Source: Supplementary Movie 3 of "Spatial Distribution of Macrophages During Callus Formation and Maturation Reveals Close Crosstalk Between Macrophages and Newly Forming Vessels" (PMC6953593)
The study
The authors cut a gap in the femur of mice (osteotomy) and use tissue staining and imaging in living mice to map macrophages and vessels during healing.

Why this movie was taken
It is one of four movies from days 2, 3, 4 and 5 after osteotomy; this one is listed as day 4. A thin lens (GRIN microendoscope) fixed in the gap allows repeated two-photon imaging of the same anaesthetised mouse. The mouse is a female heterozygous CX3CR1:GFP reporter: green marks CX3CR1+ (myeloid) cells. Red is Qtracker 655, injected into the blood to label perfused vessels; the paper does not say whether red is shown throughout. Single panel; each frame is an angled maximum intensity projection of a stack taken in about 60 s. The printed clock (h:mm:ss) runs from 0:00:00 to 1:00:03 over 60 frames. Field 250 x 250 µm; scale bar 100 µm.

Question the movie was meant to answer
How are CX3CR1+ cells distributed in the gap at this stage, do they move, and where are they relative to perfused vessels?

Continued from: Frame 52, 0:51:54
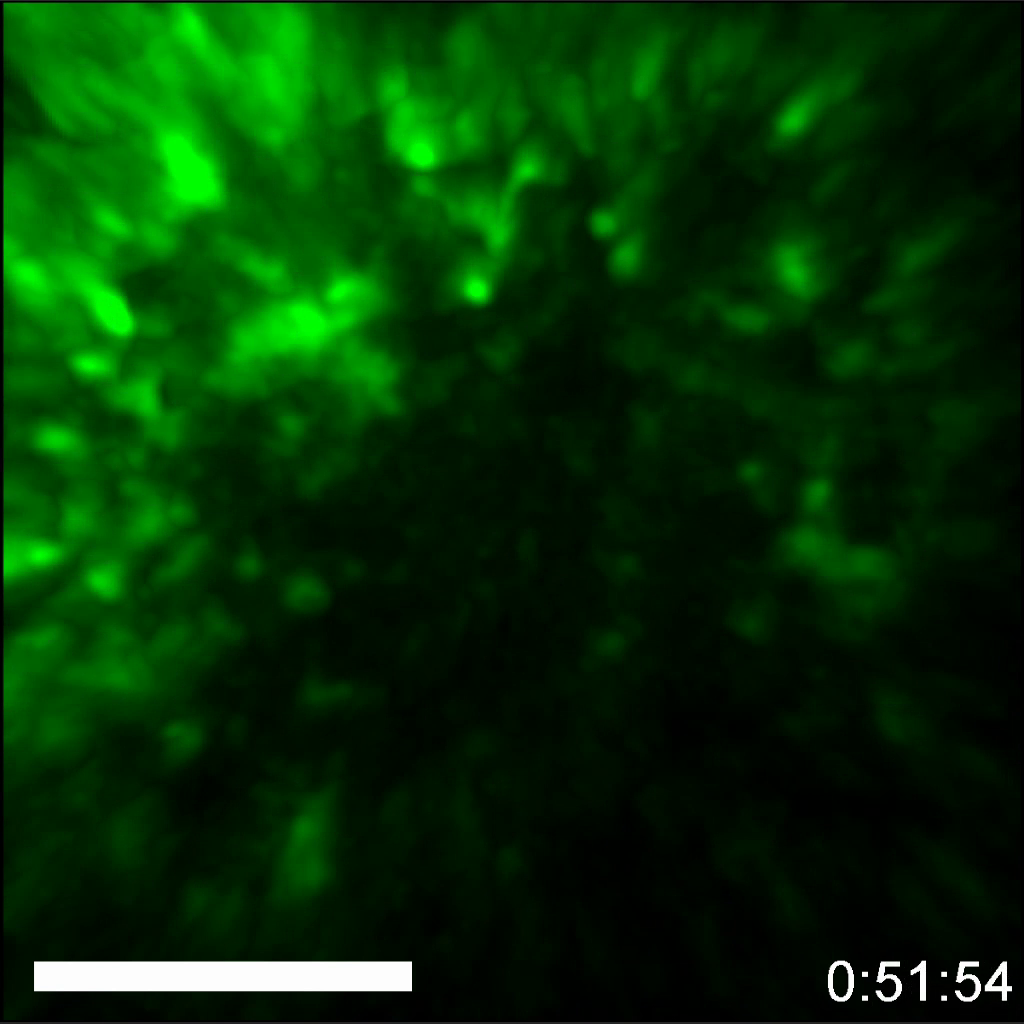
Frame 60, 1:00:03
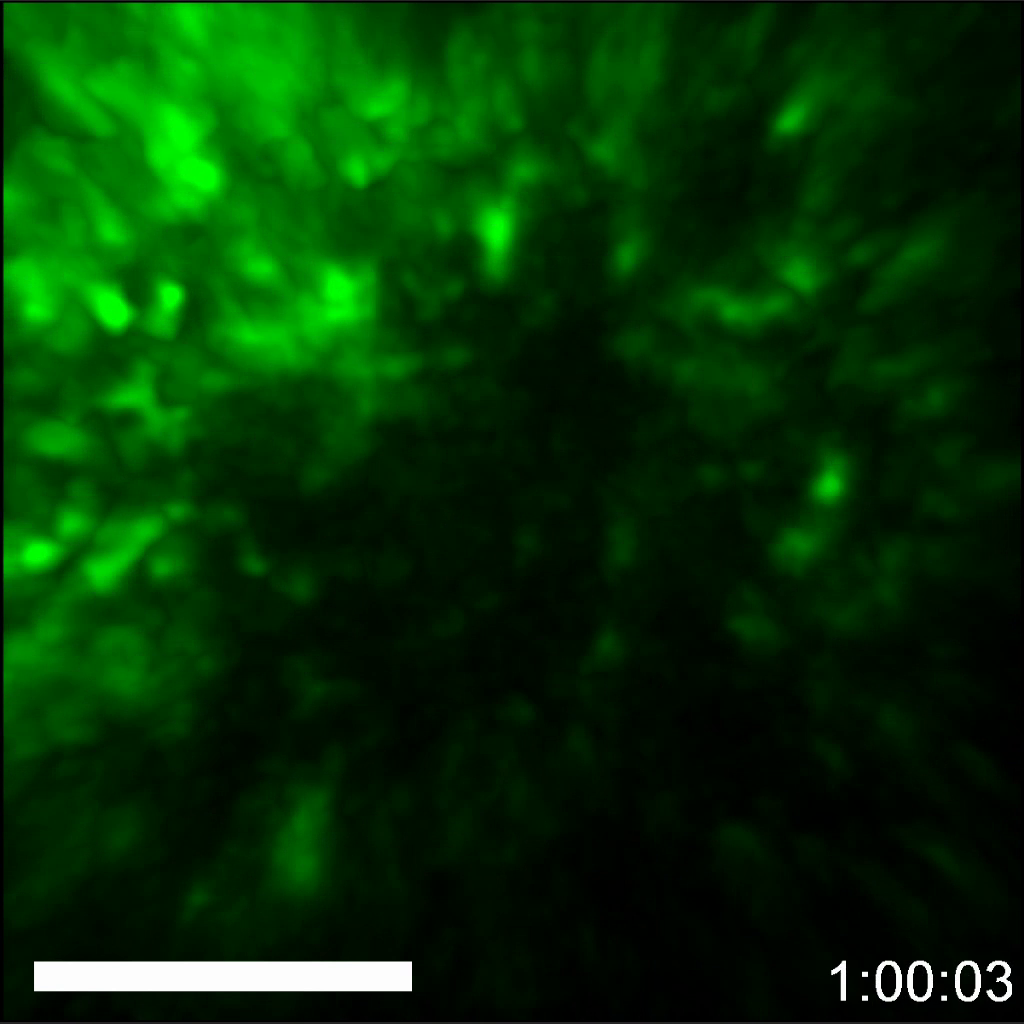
CX3CR1+ cells end the hour with a few fast movers among slowly rearranging neighbours. In the crowd, a small body just below an anchored, elongated cell crawls around that cell's end. Minute by minute it reaches the tip, bends around it with it in a U, and within about five minutes stands apart on the other side, about 15 µm away, where it stops. It covers nearly 30 µm, up to 11 µm in a minute, while the anchored cell barely moves. Its brightness persists along the path, so migration past a neighbour fits best; a process that swelled and lost its link is less likely, and division is not shown.

Below the broad vessel, the strand's bead vanishes at about four minutes and GFP gathers some 14 µm back, probably by retraction. That corrects my earlier anchoring reading: the probe was temporary. By the narrow vessel's former path, the flank cell that had held for about 40 minutes fades and is gone by six minutes, while its neighbour remains. It may have left, died or slipped out of depth; no crossing is seen.

On the far flank, diffuse GFP condenses into two compact bodies, and nearby segments join into a curved strand about 30 µm long. Qtracker remains undetectable, so the hour shows perivascular placement early but cannot link this late movement to flow.

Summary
Four days after osteotomy, the healing gap holds a dense CX3CR1+ myeloid population beside vessels carrying Qtracker at the start. In repairing tissue generally, such cells clear debris and support vessel growth; neither is demonstrated here. Over minutes, most cells behave like settled macrophages, reshaping while keeping position; over the hour their arrangement slowly turns over, yet the sparse centre does not fill.

A minority moves clearly. A cell on the narrow vessel slides about 12 µm by 0:08:08 and 7 µm more by 0:13:14, then is lost. A probable second cell appears over the bulge at 0:14:15, reaches the vessel's flank by 0:16:17, holds there for about 40 minutes and is gone by 0:58:01. Near the lateral vessels, a GFP body appears about 15 µm into sparse tissue by 0:27:29, probably by protrusion and rear retraction. Below the broad vessel, a strand extends by 0:43:46 and is gone by 1:00:03, consistent with temporary probing. One crowd cell crawls nearly 30 µm past a neighbour between 0:51:54 and 0:57.

Qtracker reaches farther along the narrow vessel by 0:14:15, fades by 0:27:29 and nearly vanishes by 0:43:46. Flow or depth changes could explain the extension; a field-wide loss of tracer signal explains the fading better than local vessel changes.

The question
The movie answers partly. Distribution is clearest: CX3CR1+ cells crowd one side and are sparse across the centre and far flank at 0:00:00, and that pattern persists at 1:00:03, though uneven light collection may exaggerate it. Movement is well supported over minutes: across eight minutes about three quarters of the brightest GFP bodies still have a body within 4 µm, while a few cells relocate 10–30 µm. After the full hour only about a quarter do, so slow creeping, reshaping and depth changes add up. One-minute sampling, projection and depth drift leave some identities uncertain. Vessel relations are answered only early: frames from 0:00:00 to 0:27:29 show cells beside or overlapping Qtracker, but cannot reliably separate intraluminal from perivascular positions. From 0:43:46, current perfusion cannot be judged.

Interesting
First, the narrow vessel hosts two behaviours, stop-and-go crawling at 2–4 µm/min while moving and then a 40-minute hold on the flank, probably by two different cells. The holder could be a monocyte arresting, or a macrophage on the vessel wall. I am confident of the hold, moderately sure of the two cells, unsure of side or identity. Label endothelium, image optical sections faster, and block integrins.

Second, cells at the sparse border extend and withdraw without filling it. They could be probing for debris, chemokines or matrix footholds, or the centre could resist entry. Confidence is moderate for probing, low for cause. Image matrix and dead-cell labels together, then perturb chemokine receptors or matrix.

Third, Qtracker halves by about 0:19 in every vessel together and is lost within the hour, while overall GFP hardly changes. The day 5 movie fades likewise, which argues against a local perfusion failure. A related Qtracker had an 18.5-hour plasma half-life in mice (PMC1964885), so ordinary blood clearance alone seems too slow; bleaching or reduced detection may contribute. No Qtracker spots remain in cells or tissue, so visible uptake or retained leakage is not supported. I am confident of the fading, not its cause. Reinject tracer, sample blood and stain endothelium.

